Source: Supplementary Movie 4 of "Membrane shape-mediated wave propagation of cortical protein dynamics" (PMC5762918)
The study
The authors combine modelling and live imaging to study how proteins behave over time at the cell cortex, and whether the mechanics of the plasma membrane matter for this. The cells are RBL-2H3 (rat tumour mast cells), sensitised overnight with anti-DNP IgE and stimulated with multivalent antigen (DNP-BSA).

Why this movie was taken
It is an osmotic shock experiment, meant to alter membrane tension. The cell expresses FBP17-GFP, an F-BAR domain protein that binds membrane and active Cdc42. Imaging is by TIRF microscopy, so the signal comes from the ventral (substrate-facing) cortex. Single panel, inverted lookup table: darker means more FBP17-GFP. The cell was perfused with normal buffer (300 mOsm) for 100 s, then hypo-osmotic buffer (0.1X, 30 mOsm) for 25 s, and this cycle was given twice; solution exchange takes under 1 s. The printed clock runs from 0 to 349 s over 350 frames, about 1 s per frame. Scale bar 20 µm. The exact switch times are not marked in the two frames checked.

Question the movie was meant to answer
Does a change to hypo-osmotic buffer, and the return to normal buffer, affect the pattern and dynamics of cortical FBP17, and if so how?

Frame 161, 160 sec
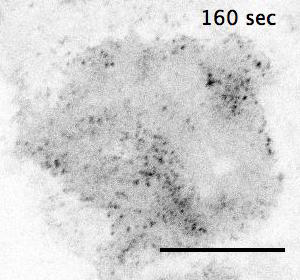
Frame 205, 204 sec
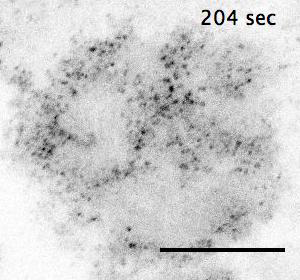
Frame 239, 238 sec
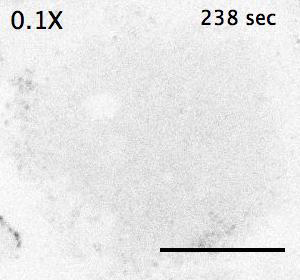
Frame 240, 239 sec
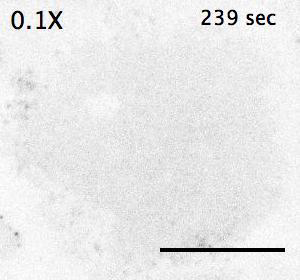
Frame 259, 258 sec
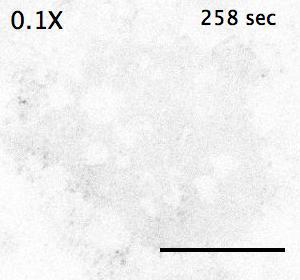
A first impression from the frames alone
FBP17 lines the rims of pale areas, including a sharp line as one closes. Seen: at 139 s a small pale area has a nearly complete FBP17 rim. At 149 s, when most of the cortex is in a trough, a dense line several µm long sits on the edge of a closing pale area. At 269 s FBP17 lines parts of several jagged pale areas. Established: FBP17 is an F-BAR protein that favours curved membrane and promotes actin assembly through N-WASP. Inference: the rim may be a curvature-selected site, and FBP17-driven actin could help reseal the recess. The 149 s line is the strongest case because local wave activity is low there. Plain exclusion from the pale area cannot explain an excess at its edge.

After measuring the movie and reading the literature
FBP17 gathers on rims of shrinking membrane gaps
In one mast cell returned from very dilute to normal buffer, pale gaps open underneath, and as they shrink a membrane-bending protein collects on parts of most of their edges, once as a line and once as a small ring, but nothing shows that it helps close them.

First, the limits. There is one cell, two recoveries and one channel. Curvature, actin and resealing cannot be tested here, and the measurements that bear on resealing do not support it.

When the cell returns from 30 to 300 mOsm, pale areas open beneath it and shrink over tens of seconds. They resemble vacuole-like dilations: water trapped between ventral membrane and substrate on such a return, later resorbed with actin's help (PMC4490354). That identity is inferred.

The rims are real but partial and late. In 14 of 17 tracked pale areas, some of them fragments of one gap, bright FBP17 is denser at the rim than farther out. In the late windows the pooled excess is 2.5-fold and 2.0-fold. With the masks kept and puncta taken from 17 other times, no value was as high in either recovery. In the early windows there is no excess beyond this control. Frame-by-frame ratio tests reach p<=0.05 in only 7 of 36 frames, and my first two statistics found none, for reasons of mask placement.

Two objects stand out. One line, visible for ten frames, moves about 1.8 um with the retreating edge and exceeds the cell's 99.9th brightness percentile in frames 146-150, while bright cortex in the cell falls to a trough. One small ring forms round a pale spot in quiet interior at 260-264 s, ahead of the surrounding activity. The 214-217 s example is a broad annulus of ordinary puncta. Elongated clusters are no rarer before shock.

Does FBP17 help closure? At the main gap the line side retreats 12 px and the opposite side 14 px. Rim brightness predicts retreat no better than chance in recovery 1 and only weakly in recovery 2.

Hyper-osmotic pale areas lack bright rims, so a boundary alone does not suffice; but FBP17 assembly is lost there, and a plain geometric effect is not excluded.

The paper reports reversible loss of waves. The passages searched, Fig. 4 and Supplementary Fig. 5 show no gaps or rims. FBP17's curvature sensing and role in osmotic tension are known, as is actin-dependent resorption of dilations. What remains new is FBP17 on their margins, in one cell. I found no such report, in a limited open-access search. The deciding experiment is FBP17 beside a plain membrane marker, interference imaging and an actin reporter during the return, with F-BAR and SH3 mutants.

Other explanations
1. Ordinary FBP17 puncta, excluded from the gap and piling up at or deflected by it (about 25%). For: early windows show no excess; 214-217 s annulus; elongated clusters are as common or commoner before shock, 0.57 per frame versus 0.14 and 0.50 in recoveries. Against: late excess vanishes when puncta are taken from other times; line persists while cell-wide activity falls; ring precedes local activity.
2. Geometry: sloping or folded membrane gives more signal per pixel for any marker (about 15%). For: no membrane marker. Against: Movie 5 edges rise monotonically or nearly so, with bright fraction <=0.003 in the diffuse phase; imperfect, because cytosolic signal rises and assembly is lost there.
3. FBP17-GFP tubules or a scar of a closed gap (about 5%). For: a line at x155-190, y90-115, frames 268-278, has no clear pale area beside it. Against: the main line follows the edge. The authors' reply says their waves are shallow undulations, not tubules.
4. Display, drift, saturation or repeated frames (<2%): no duplicates; line unsaturated, moves with one local edge.

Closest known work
Nearest: PMC4490354 (passages opened). VLDs about 2 um wide form ventrally on return from hypo-osmotic medium, open the actin mesh, and are resorbed in about 3 min by an actin- and ATP-dependent process. Same kind of gap very probably. What is left as new: FBP17 at their margins during shrinkage, in one cell.
PMC6925243 (passages opened): FBP17 buffers tension under hypo-osmotic shock through caveolar rosettes that re-form on return; nanoscale, no micrometre gap rims in passages read.
PMC10569792 (passages opened): IRSp53 and actin flatten evaginations after compression; F-BAR proteins at necks only suggested.
PMC12864879 (passages opened): FBP17 senses curvature and boosts N-WASP/actin nucleation on nanobars; no osmotic gaps.
PMC6057269 (abstract only): F-BAR FCHSD2 annulus round clathrin pits; other protein and scale.

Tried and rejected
Oversized cell polygon and puncta-peak statistic: no excess anywhere, often none at the rim; rejected because it included background outside the cell and the smoothed mask hid near pixels. Ring at 1-5 px with a percentile-based bright threshold: no excess (0.01-0.84) in any of 21 frames; its profiles showed the first 2-3 px lie in the intensity shoulder, so 2.5-6.5 px was chosen afterwards. Robustness over 16 settings and a time-shift control were then run; early windows stayed negative. Rim brightness versus retreat: null in recovery 1, weak in recovery 2. Line side versus opposite side: no faster closure. Elongation as a sign of an unusual structure: rejected. Movie 5 as strict geometry control: rejected.

